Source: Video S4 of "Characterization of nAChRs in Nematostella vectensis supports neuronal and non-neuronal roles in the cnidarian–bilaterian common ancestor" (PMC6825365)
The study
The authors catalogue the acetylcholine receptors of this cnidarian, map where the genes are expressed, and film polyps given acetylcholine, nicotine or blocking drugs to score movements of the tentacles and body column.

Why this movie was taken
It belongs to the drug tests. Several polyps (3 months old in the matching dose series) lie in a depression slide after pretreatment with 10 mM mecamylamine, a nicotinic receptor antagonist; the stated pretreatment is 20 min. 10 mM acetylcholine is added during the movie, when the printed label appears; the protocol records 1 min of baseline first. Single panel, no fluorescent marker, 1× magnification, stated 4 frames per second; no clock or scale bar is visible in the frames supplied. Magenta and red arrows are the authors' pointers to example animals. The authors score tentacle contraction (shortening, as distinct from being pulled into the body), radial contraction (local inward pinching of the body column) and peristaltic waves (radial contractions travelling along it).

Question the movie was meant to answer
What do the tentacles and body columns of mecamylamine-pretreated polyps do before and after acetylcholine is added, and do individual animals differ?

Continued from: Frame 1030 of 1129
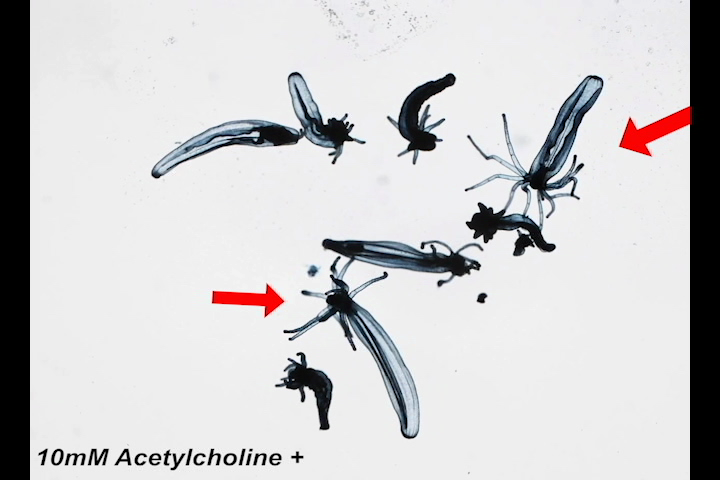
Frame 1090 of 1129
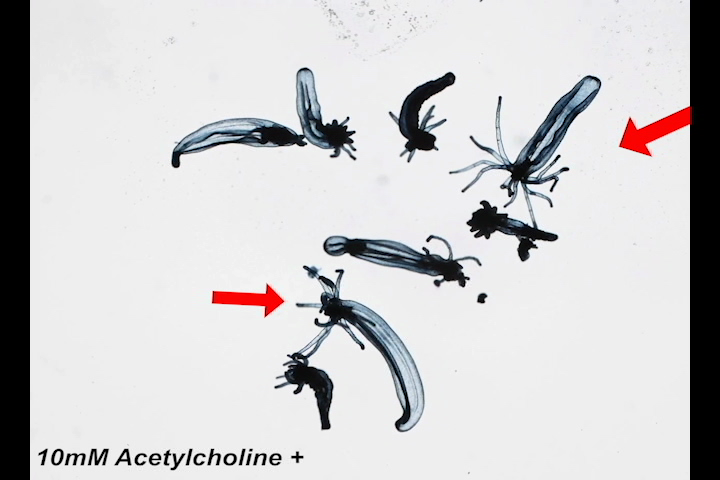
The horizontal polyp re-expands its narrowed foot end more than seven minutes after acetylcholine arrived on the one-minute-baseline scale. The dark tip swells into a translucent bulb, mostly within about three images, while a neck forms between it and the dark gut mass. Circular muscle at the tip probably relaxes as contraction closer to the mouth pushes gut fluid footward. The narrowing may therefore have shifted a short way toward the mouth, the best hint of peristalsis so far, but no pinch crosses the column.

Foot movement is not unique to this animal: the far-left polyp's foot narrows, darkens and hooks while its column shortens, and the left arrowed animal's foot curls as its column arches. Column muscle thus remains active in an arrowed polyp whose tentacles stay partly extended, though several look short and thick near the mouth. Its outer tentacles reach the smallest polyp's crown.

At its other end the far-left polyp shows a second short projection, so tentacle emergence continues while its foot contracts. The curved polyp straightens its column but keeps stubby tentacles. The right arrowed crown stays long, still consistent with nicotinic block there.

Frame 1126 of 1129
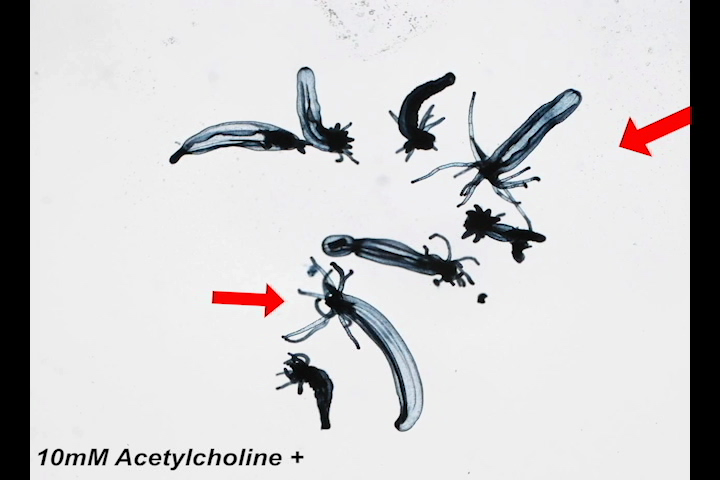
The horizontal polyp pushes gut contents into its foot, supporting the earlier idea of footward pumping. Its dark mass starts on the mouth side of the neck, squeezes through it and, mostly in the last two or three images, comes to lie inside the bulb. Circular muscle nearer the mouth probably drives this while the foot stays relaxed, but the neck shifts only slightly, so a full peristaltic wave is still not shown. Its front tentacles also lengthen and separate, resuming recovery.

The right arrowed polyp swings and moves bodily sideways with column length nearly unchanged, so drift is likelier than contraction. One tentacle stays on the curved polyp, which shifts slightly the same way; adhesion and towing are possible, as is shared flow.

The left arrowed polyp's outer tentacles let go of the smallest polyp's crown, while others thicken or bend. The far-left polyp's projecting tentacles now reach the magenta-marked polyp's column. Nearly eight minutes after acetylcholine arrived, on the one-minute-baseline scale, the right arrowed crown remains largely extended, the left partly so, and the curved and magenta-marked crowns stubby. Nicotinic block remains plausible but apparently unequal between animals, and contact or residual signalling cannot be excluded.

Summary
Each polyp is a muscular, fluid-filled tube. Longitudinal muscle shortens or bends tentacles and column, circular muscle pinches the column, gut fluid re-extends relaxed regions, and a nerve net coordinates them. The file repeats each image about seven times, so frame number is not a clock; if the 17 baseline images fill the protocol's minute, images are about 3.5 s apart and exposure lasts nearly 8 min. During baseline, mecamylamine-treated polyps kept moving, so the antagonist had not paralysed them. After acetylcholine was announced (about frame 127) and a pipette appeared (frame 136), water flow displaced the arrowed animals, which then swung partly back, and their crowns stayed long. Local tentacle curling appeared in the right arrowed animal by frame 520 and partly reversed. By frame 715 the horizontal and curved polyps had clearly contracted their tentacles; the first partly recovered, while the second stayed stubby. The magenta-marked polyp bent its column strongly and also ended with mostly stubby tentacles, whereas the far-left animal, withdrawn until about frame 870, put out one or more tentacles. The horizontal polyp moved a gut mass footward from about frame 720 and finally into its re-expanded foot. At the end the right arrowed crown was mostly long; the left retained some long tentacles beside shorter, thicker ones, suggesting partial contraction.

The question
The movie answers this partly. It clearly shows differences between animals. Before acetylcholine, tentacles ranged from long and spread to short or withdrawn, and some columns were already scalloped. Afterward, neither arrowed polyp showed prompt, crown-wide tentacle contraction (frames 136–301), as expected if mecamylamine blocks the response. In the authors' companion movie without the antagonist, many crowns shortened within about four images of the announcement and later re-extended. Here contraction came much later, clearly in two unmarked polyps (frames 610–820), probably in the magenta-marked one (by frame 940) and partly in the left arrowed crown (frames 940–1126). Columns bent and pinched locally; the best hint of peristalsis was footward pumping, without a complete wave. The comparison uses different animals, and one antagonist alone cannot establish that nicotinic receptors are required.

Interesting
1. Contraction came late in the horizontal and curved polyps, whose crowns met before it. It could reflect incomplete or fading block, slow penetration, contact or spontaneous activity; in the authors' medium-only movie one polyp also shortened its tentacles when plain medium was added. I am confident of the contraction, not its cause. Test isolated polyps across mecamylamine doses, with acetylcholine or vehicle and gentle touch as separate treatments.

2. The curved polyp straightened its column while its tentacles stayed stubby (frames 940–1090). Crown and column may have separate motor control or receptor sensitivity. I am fairly confident they were uncoupled here. Apply acetylcholine locally to each region, image calcium in muscle and neurons, and compare isolated tentacles with columns.

3. Feet narrowed, darkened or curled in the horizontal, far-left and left arrowed polyps, all late (frames 960–1126), while the far-left animal was putting tentacles out. This might be a delayed response through receptors that mecamylamine spares, or spontaneous pumping. The movements are clear; a link to the drug is speculative. Score foot width blind in longer vehicle and acetylcholine recordings, then add muscarinic-type blockers or knock down candidate receptors.

